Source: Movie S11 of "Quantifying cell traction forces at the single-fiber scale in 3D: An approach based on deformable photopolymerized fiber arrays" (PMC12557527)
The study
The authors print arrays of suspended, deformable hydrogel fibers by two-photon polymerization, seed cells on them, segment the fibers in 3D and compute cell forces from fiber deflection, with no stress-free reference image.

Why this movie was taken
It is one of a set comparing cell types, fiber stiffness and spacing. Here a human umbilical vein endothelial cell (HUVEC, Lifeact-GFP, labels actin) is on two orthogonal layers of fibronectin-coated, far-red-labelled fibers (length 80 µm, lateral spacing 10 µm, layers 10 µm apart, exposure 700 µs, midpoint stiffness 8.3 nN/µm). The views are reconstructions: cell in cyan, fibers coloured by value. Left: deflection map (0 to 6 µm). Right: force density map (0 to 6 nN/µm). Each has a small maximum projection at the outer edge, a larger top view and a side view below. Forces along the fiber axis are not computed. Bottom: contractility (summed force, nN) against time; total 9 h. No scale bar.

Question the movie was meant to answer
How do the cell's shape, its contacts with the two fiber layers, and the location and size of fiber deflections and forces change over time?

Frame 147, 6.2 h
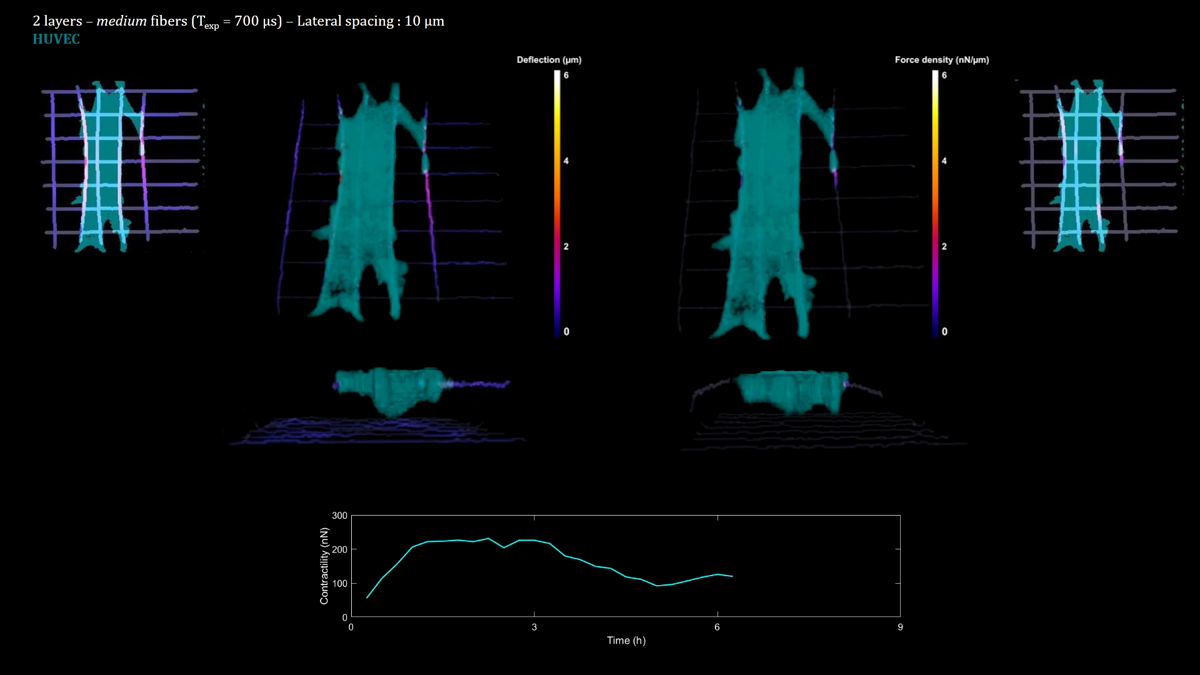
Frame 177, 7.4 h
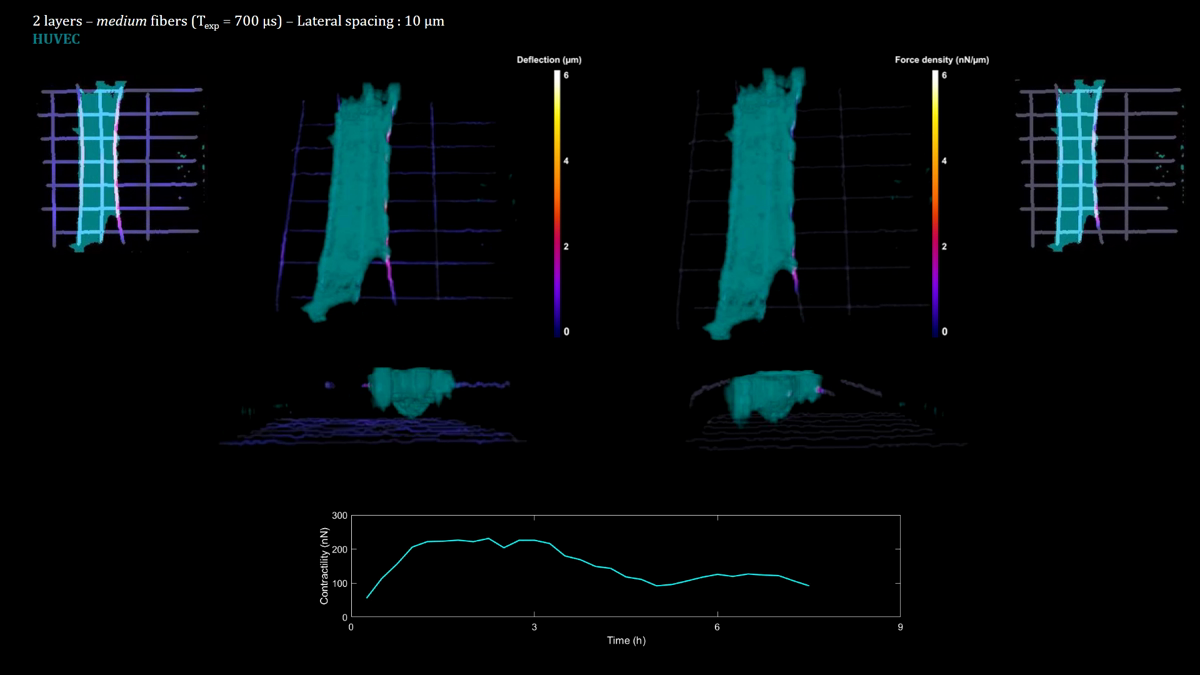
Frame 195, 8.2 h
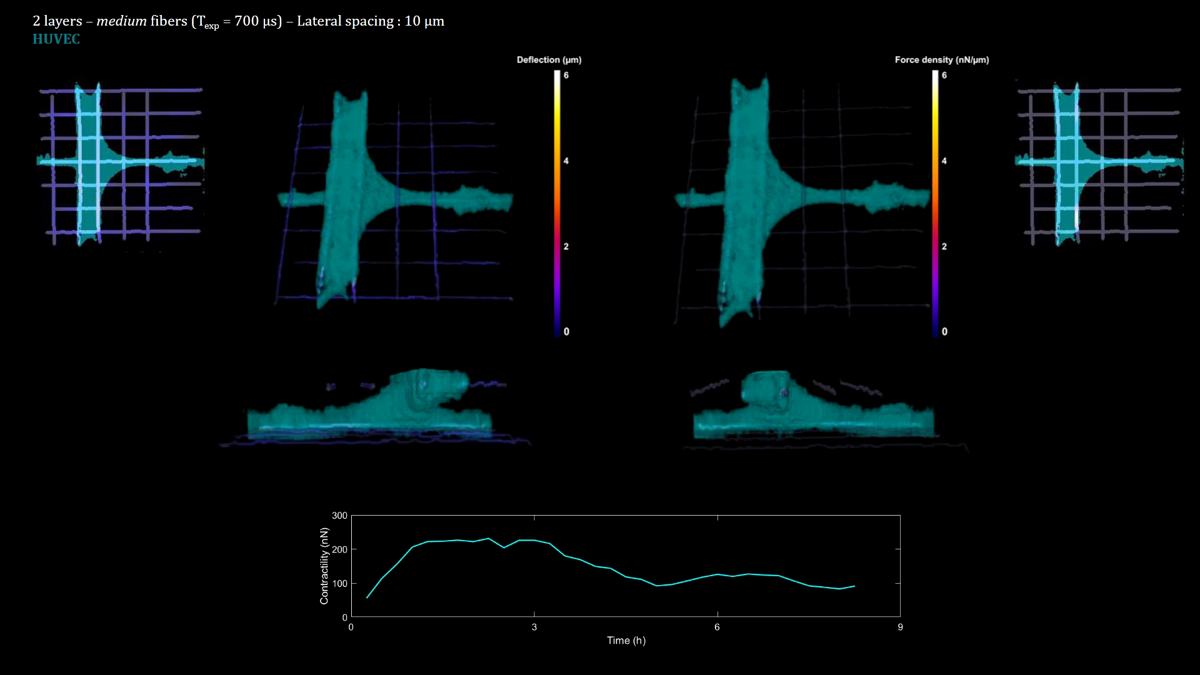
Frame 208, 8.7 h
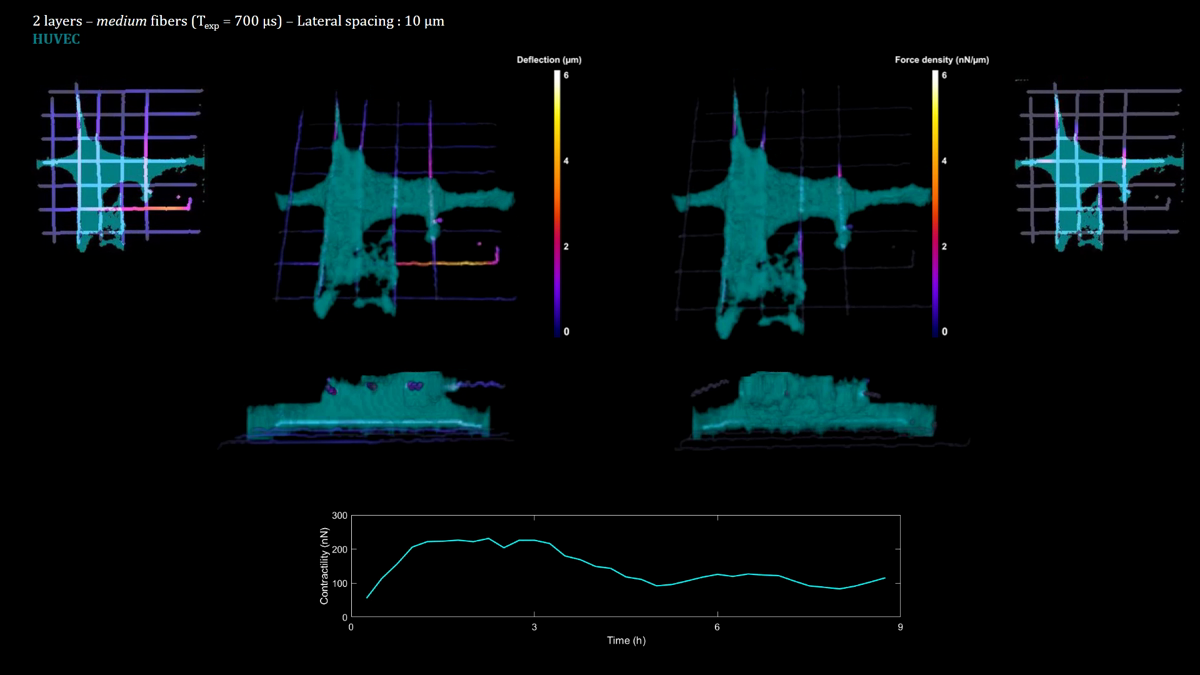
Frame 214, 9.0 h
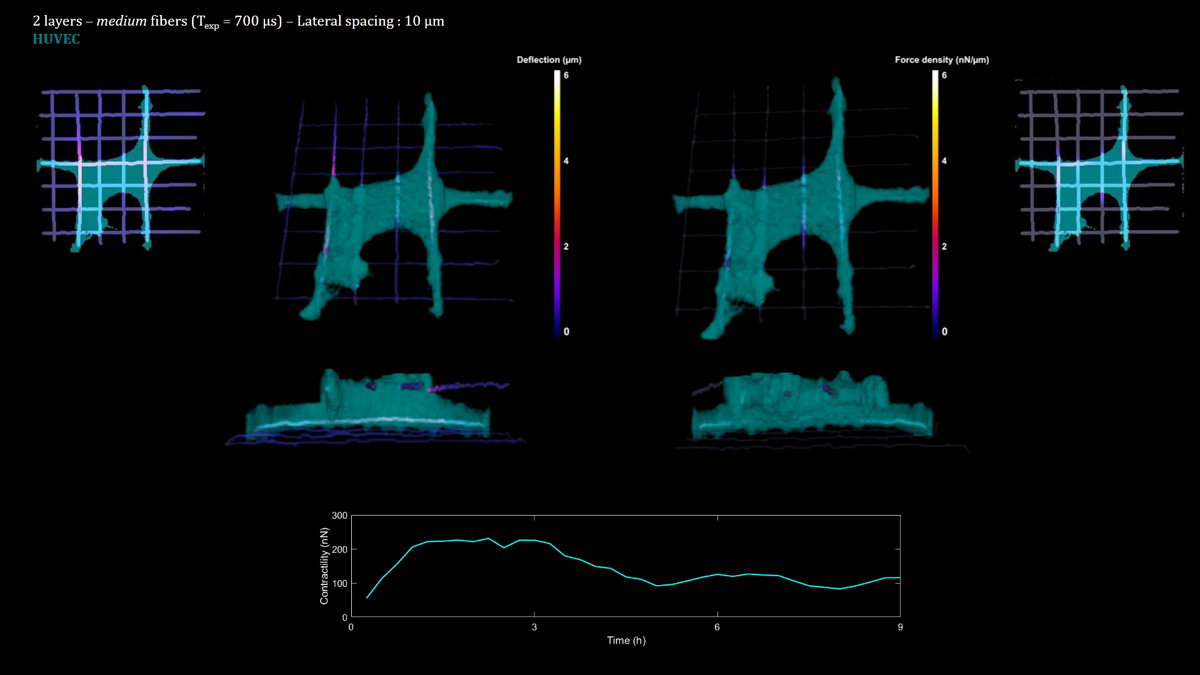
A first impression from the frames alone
Lower layer used as a bridge to climb onto a farther upper fiber. Seen: the cell catches a lower fiber by about 7.9 h and runs along it by 8.2 h. The arm reaches up to the farther of two empty upper fibers by 8.5 h, makes a short loaded branch there, and covers that fiber end to end by 9.0 h. Meanwhile a direct lacy extension across the gap to the nearer fiber disappears, and the older upper grip is trimmed. Inference: an orthogonal layer could let a cell move sideways by a down-along-up route when gaps are hard to span. The bridge is not essential, because a fourth fiber was hooked directly near 6.2 h, but that grip was lost within about one step.

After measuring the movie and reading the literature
Cell uses crossing fiber to reach distant fiber
A blood-vessel lining cell, spread on parallel suspended fibers, put an arm along a crossing fiber in the other layer and then, where that arm passed a parallel fiber it did not hold, gripped and covered that fiber; for long stretches of the same recordings, such arms led to no new grip.

First, what could not be tested: no one-layer HUVEC movie exists here and the film shows masks rather than raw actin, so whether the crossing layer helps sideways movement is open, and the evidence available leans against a strong effect.

What is seen is clear. At about 8.0 h the cell lets go of upper fiber 4, which springs back to rest, while it sends an arm along one crossing fiber of the other layer. By 8.2 h the arm is full length and the upper fibers beyond the sheet are bare. At 8.5 h a short branch sits on fiber 5 where the arm passes it, and the rest of the gap between fibers 4 and 5 is empty. Fiber 5 is bent by roughly 1.5 µm and carries force. The side view shows the cell rising from the arm to it. At 9.0 h fiber 5 is covered end to end and the old upper grip has shrunk. Two details need correction: the nearer 'empty' fiber had only just been released, and it too is touched and loaded in the web above the arm.

Counting across movies, I found five arm-associated gains of an upper fiber, in two HUVECs: two in S11 and three in the softer-fiber cell of S9. One S11 event is ambiguous because a sail from the upper sheet already lay over that fiber. Two of the five grips were brief, and the event in question is cut off two steps later. S12 showed no such gain by eye; S7 and S10/S2 could not be scored.

Against a useful bridge, arms lay across fiber 5 at about ten earlier time points of S11 with no capture, and across up to four fibers for eighteen time points of S9 with none. The single direct reach to fiber 5, at 6.2 h, was lost, but one loss is not a comparison.

A web sweeping sideways, or a brief direct reach between 15-min samples, would look similar. 'Climb' is also unsafe, because S2 and S10 appear to disagree on which fiber direction is on top.

The authors chose orthogonal layers to widen exploration and note transitions between layers; the passages and Figs. 1, 4 and 5 do not describe this event. The nearest paper opened, PMC12300551, already reports fibroblasts bridging to adjacent parallel fibers at crossings; PMC7374753 reports 3D capture of neighbouring and stacked fibers. What remains is one clean HUVEC example with a force map.

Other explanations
1. Direct reach from the upper sheet, hidden between 15-min samples (about 10-15%). For: fiber 5 was hooked directly at step 25 (6.17 h) and lost by step 26. Against: no actin in the gap outside the arm row at steps 33-35.

2. A sail-like web between sheet and arm swept onto fibers 4 and 5 from the side, rather than an upward protrusion (30-40% as the detailed mechanism, within the main explanation). For: fiber 4 is touched in the web by the same time as fiber 5. The movie cannot separate these.

3. Display or segmentation artefact (under 5%). Against: mask, deflection, force and two views agree over three steps, on a stable grid. Segmentation faults do exist elsewhere in these frames.

4. 'Up' and 'down' reversed. S2 codes the vertical fibers as the lower plane, whereas the S10 rendering of apparently the same cell draws them on top. The route through the other layer is unaffected; 'climb' is unsafe.

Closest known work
Nearest: PMC12300551 (opened). Skin fibroblasts on crossed electrospun fibers steer, anchor or bridge to adjacent parallel fibers at intersections; crossed fibers add degrees of freedom; below 50 µm spacing only bridging was seen. Same: gaining a neighbouring parallel fiber at a crossing. Differs: fibroblasts, fibers on coated glass, no force map, no arm along a layer 10 µm away.

PMC7374753 (passages read). Twines swing in 3D to fibers beside or above the cell and become force-bearing sheets; a captured fiber can become a new base for spreading; on crosshatches protrusions run mainly along existing fibers. Differs: the twine crosses free space without a guiding fiber.

PMC5809563 (not opened; abstract only): migration classified by local fiber geometry. PMC6766658 was unavailable.

Left as new: one HUVEC example in two separated suspended layers, with load on the new fiber seen when the branch first appears.

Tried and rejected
Drift and repeated frames: grid stable at the late steps, 36 real time points. Longer lifetime of arm-derived grips: rejected, since 2 of 5 were brief and the main one is cut off. Rate of direct versus arm capture: too few events, no one-layer HUVEC movie. Scoring S7 and S10/S2: noisy mask, or crowded fibers. S12 was judged by eye only. Searches for HUVEC or stacked-layer reports gave no closer paper.

